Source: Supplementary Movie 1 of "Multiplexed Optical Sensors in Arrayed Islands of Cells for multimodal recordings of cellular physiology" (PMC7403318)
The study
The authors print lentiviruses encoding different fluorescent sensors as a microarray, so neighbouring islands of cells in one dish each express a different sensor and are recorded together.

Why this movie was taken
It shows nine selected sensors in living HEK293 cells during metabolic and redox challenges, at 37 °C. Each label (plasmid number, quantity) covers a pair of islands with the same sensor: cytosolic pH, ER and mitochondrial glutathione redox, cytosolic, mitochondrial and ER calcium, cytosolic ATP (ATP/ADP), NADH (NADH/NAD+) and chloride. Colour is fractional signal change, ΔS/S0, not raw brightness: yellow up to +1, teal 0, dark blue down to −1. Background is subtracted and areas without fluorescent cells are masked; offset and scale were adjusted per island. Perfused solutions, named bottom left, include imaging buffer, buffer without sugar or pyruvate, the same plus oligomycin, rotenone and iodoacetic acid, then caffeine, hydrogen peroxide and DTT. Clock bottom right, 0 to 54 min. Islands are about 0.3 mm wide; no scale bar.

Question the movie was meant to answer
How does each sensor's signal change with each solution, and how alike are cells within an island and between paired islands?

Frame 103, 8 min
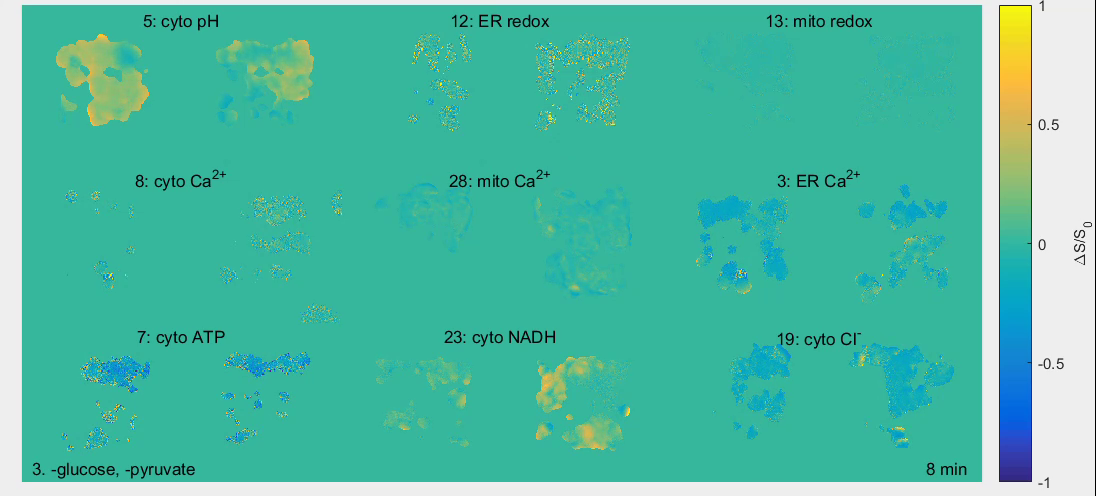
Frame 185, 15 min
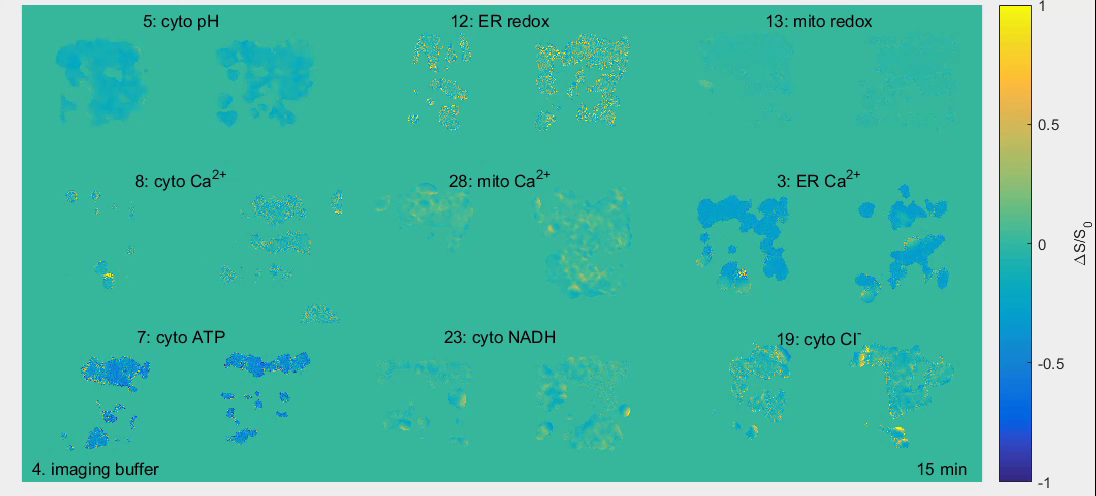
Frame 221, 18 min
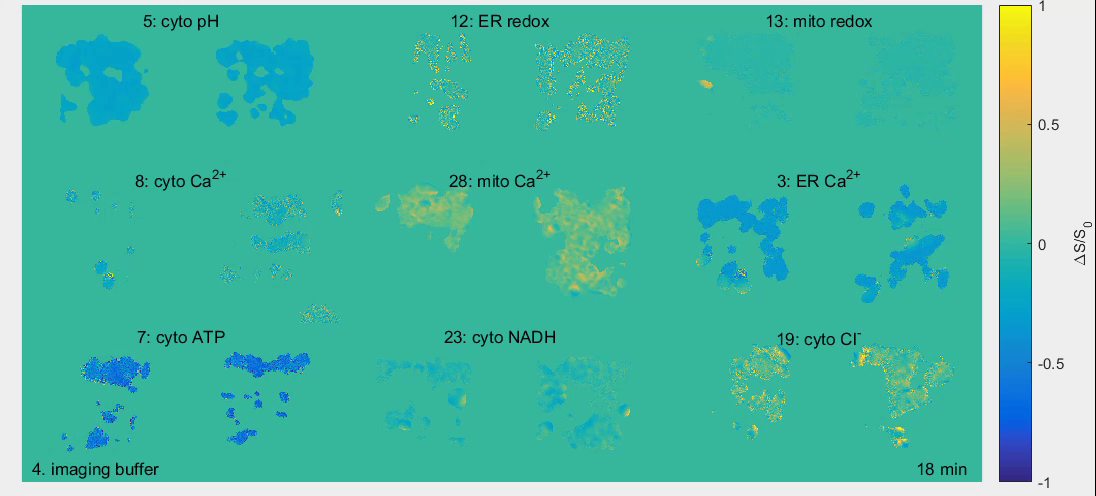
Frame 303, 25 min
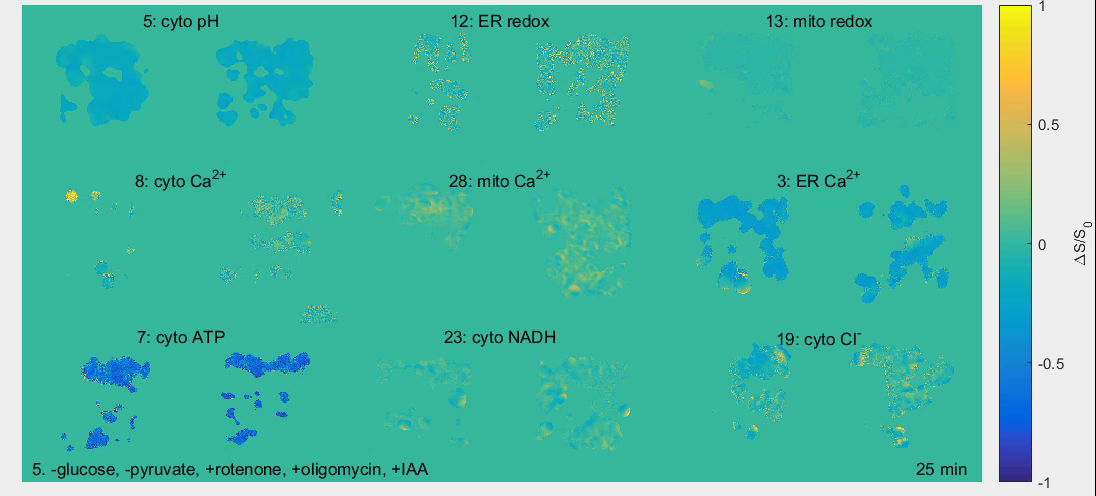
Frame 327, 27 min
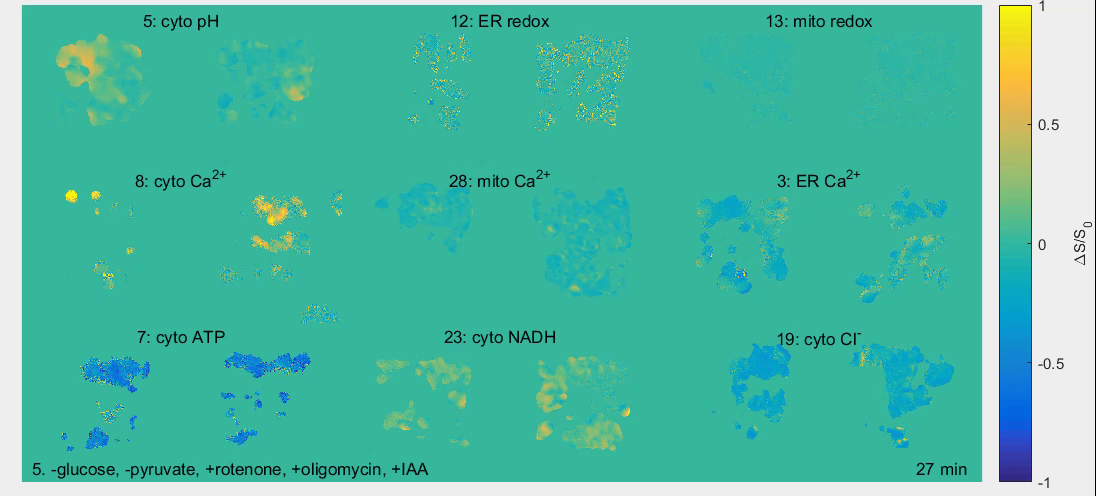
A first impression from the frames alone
Cells seem to keep a fixed local order of response across two different metabolic challenges. Seen: many of the same patches respond early or strongly in both withdrawals. The left pH island leads the right. In the right ER calcium island the diagonal cluster rises early, while the upper-left and upper-middle cells of the left island stay low longest. The lower ATP/ADP clusters leave their low state before the dense upper strip. The same NADH patches (one side and the lower cluster of the right island) are highest. Established: bath exchange is faster than this, because NADH on refuelling and mitochondrial redox under peroxide change within seconds to tens of seconds. Inference: cells may hold a stable local property, such as lactate or glycogen reserve, buffering, MCT activity, crowding, or metabolic coupling through gap junctions, that sets when acid production fails. The pattern spreads through neighbours, so it may be a collective front rather than independent cell clocks. Only two challenges were given, and thickness or expression level could also be fixed in space.

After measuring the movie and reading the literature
Some cell patches tend to respond first again
When cultured kidney cells in one dish lost their fuel twice, about twenty minutes apart, patches that changed pH or NADH early the first time tended to do so again, clearly in three of four cell islands, but the order was loose and its cause was not tested.

HEK293 cells in printed islands lost sugar and pyruvate twice, the second time with blockers of glycolysis and respiration. The first reader thought the same patches led both times. In part they do; the order is not fixed.

What could not be tested comes first. There is one dish, no identical repeat, no reversed flow, no gap-junction block and no raw brightness image. No cause was tested.

I turned display colours back into signal change and timed each pixel's half-rise in each challenge. Against random maps as smooth as the data, onset agreed significantly in 3 of 8 islands and was positive in 7 of 8; combined, chance is unlikely (p 6e-6). After control for noise, edge distance and gradients, the agreement stands in both pH islands and the right NADH island (0.58-0.65). It does not stand in ATP, is marginal in right ER calcium, and is negative in left ER calcium. Pairing each island with its partner's map removes the agreement on average, but left NADH scores as well with the wrong partner and counts for nothing. Mid-rise maps agree in 8 of 8 (6 significant).

The order is loose. Between a third and three-fifths of the earliest quarter stays earliest. In the left pH island the lower sheet leads or ties once and trails the next time, while the upper-right is last twice. Detached clumps keep no clear rank in pH. pH recovery maps repeat well, NADH recovery maps do not, and patches that rise early in the left pH island recover late once and early once.

Uneven solution delivery is disfavoured: peroxide reaches the redox islands within seconds across their width. Out-of-focus light and expression cannot be fully removed. The movie is not pH-corrected, and Fig. 4 shows how strongly raw ATP and calcium signals follow pH.

My reading, for three islands only: local differences lasting about twenty minutes bias onset (0.55). Which difference is unknown. A spreading front through coupled neighbours is possible, since HEK293.T spheroids pass lactate through junctions, but blur would look the same.

The paper plots whole-island averages (Fig. 5) and calls responses largely homogeneous and concurrent. The nearest precedent opened is first-responder cells in islets, also persistent and also loose. What is left as new is the pH and NADH case in HEK293, within a limited search. Two identical withdrawals with raw images, reversed flow and junction block would settle it.

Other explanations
1. Uneven delivery of solution. Tested and disfavoured: mito redox half-rise 0.51-0.59 min (5-95%) in 2 of 2 islands, against pH spreads of 1-2 min; pH islands have opposite left-right gradients. Slow access or drug entry in thick patches is not excluded. About 0.1.

2. Fixed optical or display property. Partly tested: normalised half-times cancel multiplicative S0 error, and noise, edge and gradient controls leave 3 islands intact. Onset still correlates with the noise proxy (tA in NADH left -0.47 and right -0.34; tB in pH -0.25 to -0.30), and noise is only a stand-in for S0. Out-of-focus light and additive drift remain. About 0.2.

3. Chance overlap of smooth maps. Likely enough in NADH left, where the wrong partner scores 0.45, and in ATP; unlikely for all islands together (p 6e-6, a check, assuming islands independent and surrogate fields adequate). About 0.1.

4. Collective front through neighbours. Apparent pH speed 35-110 um/min and visible seeds, but blur and smoothing of independent timings look the same, and directions are weakly kept. Untested; could coexist with the best explanation.

5. Memory: challenge A itself sets the state seen in B. Not separable with one sequence; about 0.05.

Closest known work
Nearest, opened: PMC9506623. In pancreatic islets, first-responder beta-cell location is consistent across repeated glucose over 1-2 h, calcium spreads at 0.16-3.3 um/s, and the order is loose (35% the same cell; no significant all-cell correlation). Same: repeatable early places, loose order. Differs: excitable coupled beta cells, calcium, identical stimuli, ablation tests. Left as new: a similar loose spatial persistence of pH and NADH onset in HEK293 on fuel withdrawal, in three islands of one dish.

PMC6456002 (opened): cell-to-cell variation in mitochondrial ATP, glucose-removal against oligomycin response per cell; amplitude, other cell lines, no spatial order.
PMC5730373 (opened at passages): heterogeneous AMPK and NADH dynamics under inhibitors; no repeated onset order in passages read.
PMC5507299 (opened): lactate passes gap junctions; about 30% of lactate flux at the core of HEK293.T spheroids. A possible mechanism only.
PMC5199124 (opened at passages): distinct cell states in calcium response; no repeat test in passages read.
PMC9534548 (not opened, abstract): metabolite exchange through gap junctions.

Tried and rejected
- "Fixed order": rejected (35-59% early-quarter retention; left pH island reorders).
- All four sensors as independent evidence: rejected, no pH correction.
- ATP as support: withdrawn, rho 0.14 and 0.08 with controls, p 0.16 and 0.30.
- NADH left as support: withdrawn, wrong-partner control 0.45.
- ER Ca left timing: negative (-0.27) on few pixels, because A rise is about 0.04 over much of the island; counted in the combined test rather than dropped.
- My earlier seven-island p of 2e-7: replaced by all eight, 6e-6.
- Perfusion sweep: disfavoured.
- Duplicate frames: none.
- Front speed as evidence of coupling: rejected (inference).

